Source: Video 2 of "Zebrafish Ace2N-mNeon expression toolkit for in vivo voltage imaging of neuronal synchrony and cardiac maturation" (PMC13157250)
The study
The authors express the fluorescent voltage indicator Ace2N-mNeon in living zebrafish embryos under different promoters, and use it to record electrical activity in neurons and in the developing heart.

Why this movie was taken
It accompanies the heart recordings. A Casper embryo at 25 hours post-fertilization transiently expresses membrane-targeted Ace2N-mNeon in cardiomyocytes (cmlc2 promoter). It was incubated for 4 h in 100 µM para-aminoblebbistatin (pAB), which inhibits contraction, and mounted in agarose. After low-light voltage recording, the heart was exposed to stronger blue light (480/30 nm, 10 mW/mm², 10 s) as an end-of-session check. Single grayscale panel, one-photon widefield, 25× water objective; brightness is indicator fluorescence. At this stage the heart is a narrow tube; the frames label no regions. The movie's frame interval and scale are not given; the file has 800 frames.

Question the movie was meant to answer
What, if anything, does the pAB-treated heart do during blue-light exposure, and when and where?

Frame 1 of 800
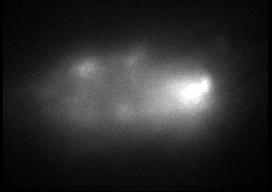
The embryonic heart at this stage is a tube of myocardium lined by endocardium. In zebrafish of this age, pacemaker cells at the venous end start each beat; depolarization passes from cell to cell toward the arterial end, calcium enters the cytoplasm, and myosin pulls on actin to squeeze the tube in a wave. pAB blocks that last step by holding myosin II in a state that binds actin weakly, so action potentials can continue without movement. Ace2N-mNeon sits in the cardiomyocyte membrane and dims as the cell depolarizes, so its signal can be read as voltage only if the tissue stays still.

Stronger blue light now tests that uncoupling. The original blebbistatin is inactivated by blue light and becomes phototoxic; pAB is known to be more photostable, so returning contraction would suggest that the block is incomplete or failing.

The cardiomyocytes express the indicator unevenly, as expected from transient, mosaic expression: one end holds an intensely bright cell group with a small knob at its tip, while the rest shows a dim haze with a few faint patches. Much of that haze is probably out-of-focus light. A single frame cannot show whether the heart is quiet or beating, or which end is venous.

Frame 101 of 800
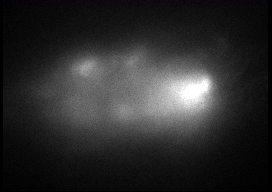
The heart is already beating, weakly, as the recording opens. The cardiomyocyte patch nearest the far end (the end opposite the bright group) starts displaced inward and relaxes outward within about 20 frames. It is drawn in again, peaking near frame 59, by roughly 3% of the tube's width. About 10 frames later the extreme far tip brightens by about 3%, and a few frames after that the neighbouring stretch of the opposite wall brightens too. An inward pull followed by ordered changes along the wall is what a weak squeeze of the myocardium would produce, so some myosin is probably pulling on actin despite pAB.

The block still looks strong, because the movement is tiny. The intensely bright cell group and its knob do not measurably move, so this end is either held more firmly by pAB or not contracting.

The brightening is opposite in sign to Ace2N-mNeon reporting depolarization. It more likely comes from labelled membrane bunching or moving through focus, so it is not a voltage reading.

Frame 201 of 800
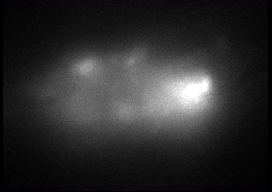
The heart beats twice more, and the spacing is regular. The far-end cardiomyocyte patch is pulled toward the axis near frames 123 and 187, again 64 frames apart, by about the same small distance as before. Each time the far tip brightens about 10 frames after the inward peak and the opposite wall beside it 6 frames later still. Even spacing with a repeated internal order points to pacemaker-driven contraction rather than random twitches or focus drift.

At mid-tube the patches on the two walls approach each other only very slightly, by about 1% of the distance between them. The bright group and knob stay still. The squeeze is therefore strongest toward the far end and fades along the tube.

In older larvae, pAB cut the amplitude of contraction while leaving beat rate nearly unchanged [PMC4886532]. A regular but faint beat fits that kind of partial mechanical block, although this movie has no untreated heart for comparison. Ace2N-mNeon shows no separate dimming that could be read as voltage.

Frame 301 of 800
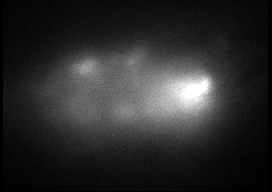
The heart keeps its rhythm, with one more contraction peaking near frame 251, exactly one 64-frame period after the last. The far-end cardiomyocyte patch is drawn inward and slightly away from the bright group, then springs back outward past its average position before creeping in again. The far tip and then the opposite wall brighten in the same order as before. A quick pull, rapid recoil and slow refilling-like drift resemble a heartbeat cycle more than a passive sway.

Zebrafish hearts normally start beating by about 24 h with slow peristaltic contractions arising at the venous pole [PMC7914448], so the electrical drive for this rhythm is expected at this age. What pAB has removed is probably most of the force: the patch still moves by only about 3% of the tube's width, and the bright group remains still.

Ace2N-mNeon has faded by little more than 1% since the start, so bleaching is slight and nothing in the tissue suggests light damage.

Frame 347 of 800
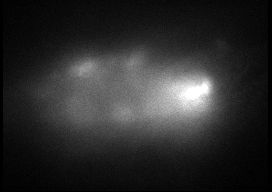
The heart makes another small beat and is then displaced as a whole. The far-end cardiomyocyte patch is pulled inward near frame 315, on schedule. From about frame 343 something different begins: the knob, the bright cell group, the patches on both walls and the faint spot beyond the bright end all move in the same direction, with the knob about 4% of a tube width from rest by the end. The shift is largest at the knob and the faint spot and smallest at the far-end patch, as if the heart were swinging about a point beyond its far end.

Both mid-tube walls are carried the same way by similar amounts, so this is not a squeeze. Movement of a spot beyond the bright end also argues that the surrounding tissue is moving. A trunk movement is the likeliest cause, since zebrafish of this age make spontaneous coils driven by spinal pacemaker activity [PMC4179717], but the trunk is not in view.

This sudden onset is unlike the slow, small, evenly timed beats, and tissue moving this fast prevents brightness from being read as voltage.

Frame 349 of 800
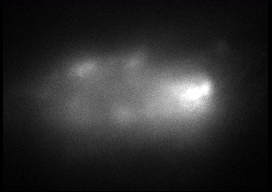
The whole heart continues to be carried in the same direction without pause. The knob and bright cell group advance by nearly equal amounts, and the cardiomyocyte patches on both walls and the faint spot beyond the bright end travel the same way. The opposite wall moves away from the tube's axis as the knob's wall moves toward it, which a contracting ring of cardiomyocytes would not do.

The small excess at the knob and spot fits a slight rotation of the organ better than local shortening at the bright tip. An external pull, probably by the trunk or neighbouring tissue, therefore remains the leading explanation. Weak contraction could be superimposed but would be hidden within this larger shift.

The bright group's most intense area shrinks as it moves, which tilt or defocus can explain, so it is not a depolarization signal from Ace2N-mNeon.

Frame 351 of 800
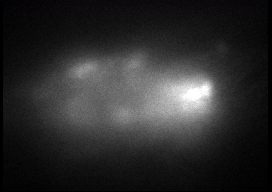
The heart is still being displaced at nearly the same speed. The knob and its cell group, the cardiomyocyte patches on both walls and the faint spot beyond the bright end all move on together, the faint spot farthest. The knob is now about 8% of a tube width from its resting place, several times farther than the far-end patch moves in a beat.

A uniform carry like this means that the force acts on the heart and its surroundings together. It fits an ongoing trunk movement or body roll better than cardiomyocytes reaching the peak of a contraction. The outlines sharpen and soften differently along the tube, so the heart is probably also tilting in depth.

There is no pause or recoil yet. The walls keep their separation to within the small range of the regular beats, so no extra squeeze accompanies the displacement.

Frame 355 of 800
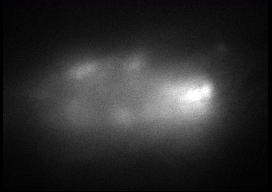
The heart moves on as one body, a little more slowly per frame than at the onset. The knob, the bright cell group, the cardiomyocyte patches on both walls and the faint spot beyond the bright end advance by almost the same amount. One wall therefore moves toward the tube's resting axis while the opposite wall moves away from it, leaving their separation almost unchanged.

Cardiomyocytes shortening around the tube should draw the walls together, so this strongly favours a displacement of the whole heart from outside, probably by trunk movement. The far-end patch also drifts away from the bright group, so the tube looks slightly longer rather than shorter. Stretching or tilting could do this, but myosin shortening the tube could not.

The bright group's smaller intense area comes with this change of posture and cannot be taken as Ace2N-mNeon reporting depolarization.

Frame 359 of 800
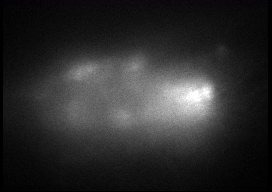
The heart is carried farther still, now about 13% of a tube width from rest at the knob. Both walls, the bright cell group, the knob and the faint spot beyond the bright end move together by similar amounts, so the tube shows no squeeze. The far-end cardiomyocyte patch lags in that direction but slides away from the bright group, lengthening the distance between the two ends by about 4% since before the displacement.

Lengthening with both walls moving in parallel is the reverse of what a contracting tube would do. It fits a pull or tilt of the heart by surrounding tissue. If the trunk is responsible, its muscle has escaped pAB at least in part, because the drug also weakens fast skeletal-muscle movements in larvae [PMC4886532].

The knob separates from its cell group by a clearer notch and the bright core narrows. Both probably reflect the changed viewing angle and depth rather than cells parting or a voltage change.

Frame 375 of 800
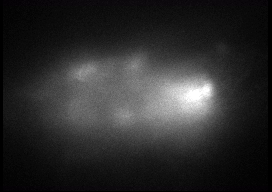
The heart reaches its greatest displacement and starts back. The knob peaks near frame 365, about 14% of a tube width from rest, lingers there for only a few frames, and has recovered about a third of the way by the end. The bright cell group, both walls and the faint spot beyond the bright end peak and turn with it, so the force on the whole heart is easing.

The far-end cardiomyocyte patch is the exception: it stays inward while the rest of the heart returns. Its next beat is due at this moment, one period after the contraction near frame 315 plus the one expected near 377, so its own contraction is probably adding to the displacement. The small heartbeat would then be continuing underneath the larger movement.

The bright core of Ace2N-mNeon is smallest at the peak and widens as the heart returns. It follows posture too closely to be read as voltage, and its recovery argues against bleaching.

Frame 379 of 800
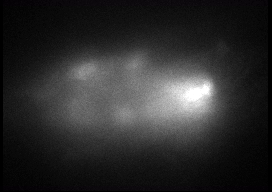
The heart is swinging back toward rest as a whole. The knob, its cell group, the cardiomyocyte patches on both walls and the faint spot beyond the bright end all retreat by similar amounts, so release of an outside pull and elastic return of the tissue explain the motion without any squeeze.

The far-end patch retreats least and stands out inward relative to the rest of the heart, most clearly near frame 377. That is one regular beat interval after the contraction near frame 315. The pacemaker and the weak contraction it drives therefore appear to have kept time through the displacement, which is further evidence that the two movements have different causes.

The faint spot fades as the heart returns, so depth is changing and Ace2N-mNeon brightness still cannot be read as voltage.

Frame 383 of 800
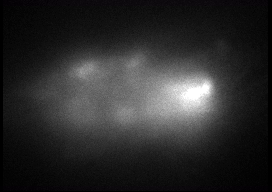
The heart continues to return as one body. The knob, its cell group, the cardiomyocyte patches on both mid-tube walls and the faint spot beyond the bright end move back by similar small amounts, and the knob now retains about two fifths of its peak displacement. There is no hinge at the bright tip and no squeeze across the tube.

The far-end patch moves outward as fast as any other region and slides toward the bright group. It is probably combining the general return with relaxation from its own beat, as calcium is cleared and the few active myosins let go.

A shared, slowing return fits tissue springing back after an external pull. Brightness rises in the bright group as it recovers its posture, so it is not evidence of Ace2N-mNeon reporting repolarization.

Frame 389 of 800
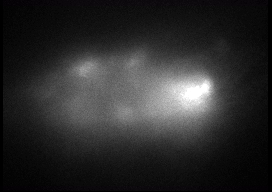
The heart's return slows but is not finished. The knob, bright cell group, mid-tube walls and faint spot beyond the bright end move back by almost identical amounts, leaving the knob about 30% of its peak displacement from rest. This equal movement fits passive return of the whole organ.

The far-end cardiomyocyte patch moves outward about twice as far as the rest. The same patch rebounds outward after each of the earlier beats, so the extra movement is probably its relaxation after the contraction near frame 377. The heart's own small rhythm thus remains separable from the larger sway.

The knob looks fuller and brighter as it comes back, which follows the change in posture and cannot be read as Ace2N-mNeon reporting repolarization.

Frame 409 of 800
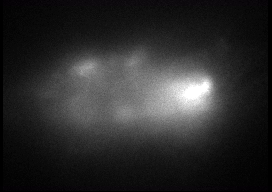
The heart's return stalls and briefly reverses. After a pause near frame 393, the knob, bright cell group, both walls and the faint spot beyond the bright end are pushed out again together, peaking near frame 401 at about 40% of the first displacement. They then fall back quickly and end closer to rest than before.

A second, smaller push in the original direction, again shared with a spot beyond the bright end, is hard to explain by simple elastic recoil. It fits a second pull by the surrounding body, perhaps a weaker trunk contraction. It is also too soon to be the next heartbeat: the last beat peaked near frame 377 and this follows by only 24 frames, much less than the regular interval.

The walls do not close beyond the small range of the beat, so there is still no strong squeeze, and moving tissue prevents a voltage reading.

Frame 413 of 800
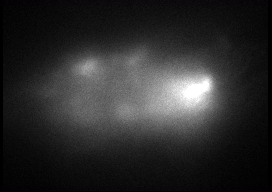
The heart swings rapidly back through its resting posture. The knob, bright cell group, cardiomyocyte patches on both walls and faint spot beyond the bright end all move together, making this the fastest movement since the displacement began. The far-end patch moves less in that direction but slides toward the bright group, undoing the earlier lengthening of the tube.

The knob's side and the opposite wall travel the same way by similar amounts, so there is no squeeze. Such a quick return across rest could be elastic recoil after the second push ends, or an active pull in the opposite direction by the body.

The pace and the shared movement mark it as part of the same body movement rather than a heartbeat. The patches also shift along the tube's length, so the tissue is probably turning as well, and Ace2N-mNeon brightness cannot be read as voltage.

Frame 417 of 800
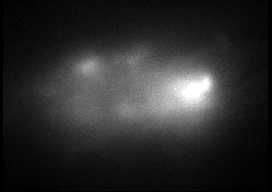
The heart passes beyond its resting posture to the opposite side. The knob and bright cell group are now displaced together by about 3% of a tube width in the reverse direction, and both mid-tube walls and the faint spot beyond the bright end have followed. The tube is carried rather than bent at its tip, and the walls do not squeeze.

A swing to the other side could be elastic overshoot. It could also be the body pulling the other way: embryos of this age pass through a stage of double coils, in which the trunk bends to one side and then the other [PMC4179717]. The sequence of a strong push, a weaker push and a reversal fits that idea, but it remains a guess without the trunk in view.

The bright group's intense area is now larger than at rest. It shrank on one side and grows on the other, so it reports posture and focus rather than voltage.

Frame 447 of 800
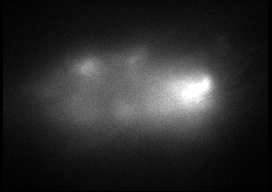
The heart swings farthest to the opposite side, then eases back toward rest. The knob, bright cell group, both mid-tube walls and faint spot beyond the bright end reach their greatest reverse displacement near frame 431, about 4% of a tube width. They have recovered more than half of it by the end, with small irregular steps. These shared movements are the tail of the body displacement, damping out.

The far-end cardiomyocyte patch again departs from the rest. It is drawn inward relative to the bright end, most strongly around frames 437–441, and then relaxes. That is about one beat interval after the contraction near frame 377, so the heart's own weak rhythm has continued without losing its timing.

The narrowing of the bright core toward its original size follows the return of posture and cannot be read as depolarization.

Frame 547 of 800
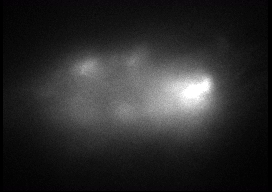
The heart settles from the body movement and its small beat stands alone again. By about frame 460 the knob, bright cell group and walls have come to rest close to their starting place, with a slight lasting shift along the tube's length, so the embryo has probably resettled a little in the agarose.

The far-end cardiomyocyte patch is then drawn inward near frame 501, three 62-frame intervals after the contraction near frame 315. The beat has therefore kept its timing across the disturbance. The far tip brightens about 10 frames later and the opposite wall 6 frames after that, the same order as before. A body movement that leaves the rhythm unaltered is unlikely to have been produced by the pacemaker.

The bright group and knob again show no measurable beat. Ace2N-mNeon brightening at the far tip remains opposite in sign to depolarization, so it more likely shows tissue bunching or moving through focus.

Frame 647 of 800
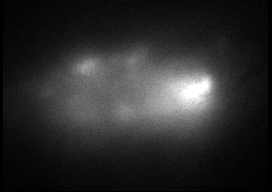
The heart beats twice, near frames 563 and 625, in a still posture. The far-end cardiomyocyte patch is drawn inward each time, the far tip brightens about 10 frames later, and the brightening then runs along the opposite wall toward mid-tube. The interval is 62 frames, slightly shorter than the 64 before the displacement. If the 800 frames span the 10 s exposure, that is a little under 0.8 s per beat.

The ordered progress along the wall suggests a peristaltic wave starting toward the far end. In zebrafish the first contractions arise at the venous pole [PMC7914448], so the far end is probably the venous one, although the wave is lost before it reaches the bright group.

The inward pull is slightly stronger than in the first beats. That could mean that a little more myosin is escaping pAB, but the heart's posture has also changed slightly. The bright group stays still and no separate Ace2N-mNeon voltage signal is visible.

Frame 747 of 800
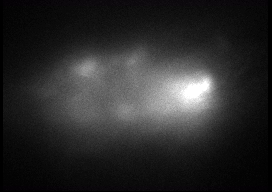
The heart continues its regular weak beat, with a contraction near frame 687 and another just reaching its peak as the interval ends. The far-end cardiomyocyte patch moves inward and rounds up each time, 62 frames apart. The patch's change at the end is thus the next beat of an established rhythm, not an isolated twitch or the start of another body movement: the knob, bright cell group and faint spot beyond the bright end keep still.

After the beat near 687 the far tip brightens about 10 frames later and the opposite wall about 8 frames after that. Contraction is still confined mainly to the far part of the tube, with only about 1% narrowing at mid-tube. pAB may hold the myosin more completely toward the bright end, or those cells may be carried in focus too poorly for small movements to show.

Brightness changes at the beat follow movement and cannot be read as Ace2N-mNeon reporting depolarization.

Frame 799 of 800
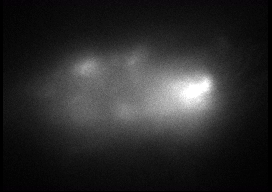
The heart completes its beat and relaxes. The far-end cardiomyocyte patch, inward at the start, springs outward within about 20 frames. The far tip brightens near frame 761 and the opposite wall near 767, then the tube rests until the movie ends, before the next beat is due. The bright group and knob do not move.

Across the exposure, the heart beats weakly and regularly from the first frame to the last. Contractions come every 62–64 frames and keep their timing through a large displacement of the whole heart between about frames 343 and 460. The squeeze is strongest toward the far end and faint at mid-tube. The inward pull has grown by roughly a fifth, which could be gradual escape from pAB but could also come from the altered posture.

The rhythm shows that a pacemaker is probably firing, but movement accompanies every brightness change, so Ace2N-mNeon gives no independent voltage sequence here.

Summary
At this stage, pacemaker depolarization spreads through coupled cardiomyocytes, calcium enters, and myosin squeezes the heart tube in a wave. pAB blocks the myosin step without necessarily stopping the electrical one. Times below assume that the 800 frames span the 10 s exposure.

The heart beats weakly and regularly throughout. The cardiomyocyte patch nearest the far end (opposite the brightly expressing end) is drawn inward by about 3% of the tube's width every 62–64 frames, about 0.8 s or 77 beats per minute. It is relaxing from a beat at frame 1, then peaks near frames 59, 123, 187, 251 and 315, and near 501, 563, 625, 687 and 749. Two further beats, near 377 and 439, can be picked out beneath a larger movement. After each clear beat a brightening of a few percent passes from the far tip along the opposite wall toward mid-tube in about 0.2 s. The mid-tube walls approach by only about 1%, and the bright end shows no measurable beat.

From about frame 343 (4.3 s) the whole heart and a faint spot beyond its bright end are displaced together. The knob reaches 14% of a tube width near 365, returns, is pushed again near 401, swings to the opposite side near 431 and settles by about 460 (5.8 s). Both walls move the same way, so this is not a squeeze.

Ace2N-mNeon fades by about 3% overall. Motion accompanies its brightness changes, so it cannot be read as voltage.

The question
The movie answers what, when and where. During blue light the pAB-treated heart contracts rhythmically but very weakly, from the first frames, mainly toward the far end (compare frames 59, 81, 563 and 585). The large movement at 343–460 is a separate displacement of the whole heart, probably by the body (frames 343, 365 and 431).

It does not show that light caused the contraction. The supplement titles this movie a restoration of contractions by blue light, but the beat is already present at its start and no dark period of this heart is shown. The companion recording of a quiescent heart at 4 days shows no comparably strong rhythm, while those under blue light at 48 and 102 hours do; the ages differ, so this is only indirect support. The rate is plausible for this age, though lower than one published mean of 106 beats per minute at 24 h [PMC13262856].

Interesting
1. The brightening travels from the far end toward mid-tube in the beats before and after the displacement (frames 59–75 and 563–579). Early zebrafish beats are peristaltic and begin at the venous pole [PMC7914448], so the far end is probably venous. I am confident of the rhythm, moderately so of the direction along that wall, and unsure of the polarity, because the wave is lost before the bright end. A labelled landmark and fast volumetric imaging would test it.

2. The beat keeps its timing through the displacement: the beats near 315 and 501 are three intervals apart. Two pushes and a reversal, shared with a spot beyond the bright end, suggest trunk coiling, which can include double coils at this stage [PMC4179717]. The shared movement is clear; its source is a guess. Imaging trunk and heart together, with neuromuscular block, would settle it.

3. The inward pull grows by about a fifth between the first and last beats. Myosin may be slowly escaping pAB, yet pAB itself is reported to be stable under 480 nm light [PMC4886532], and the heart's posture changes slightly midway. Confidence is low. Repeated light-dark cycles with vehicle controls, plus calcium imaging, would separate loss of the block from light acting on the heart directly.

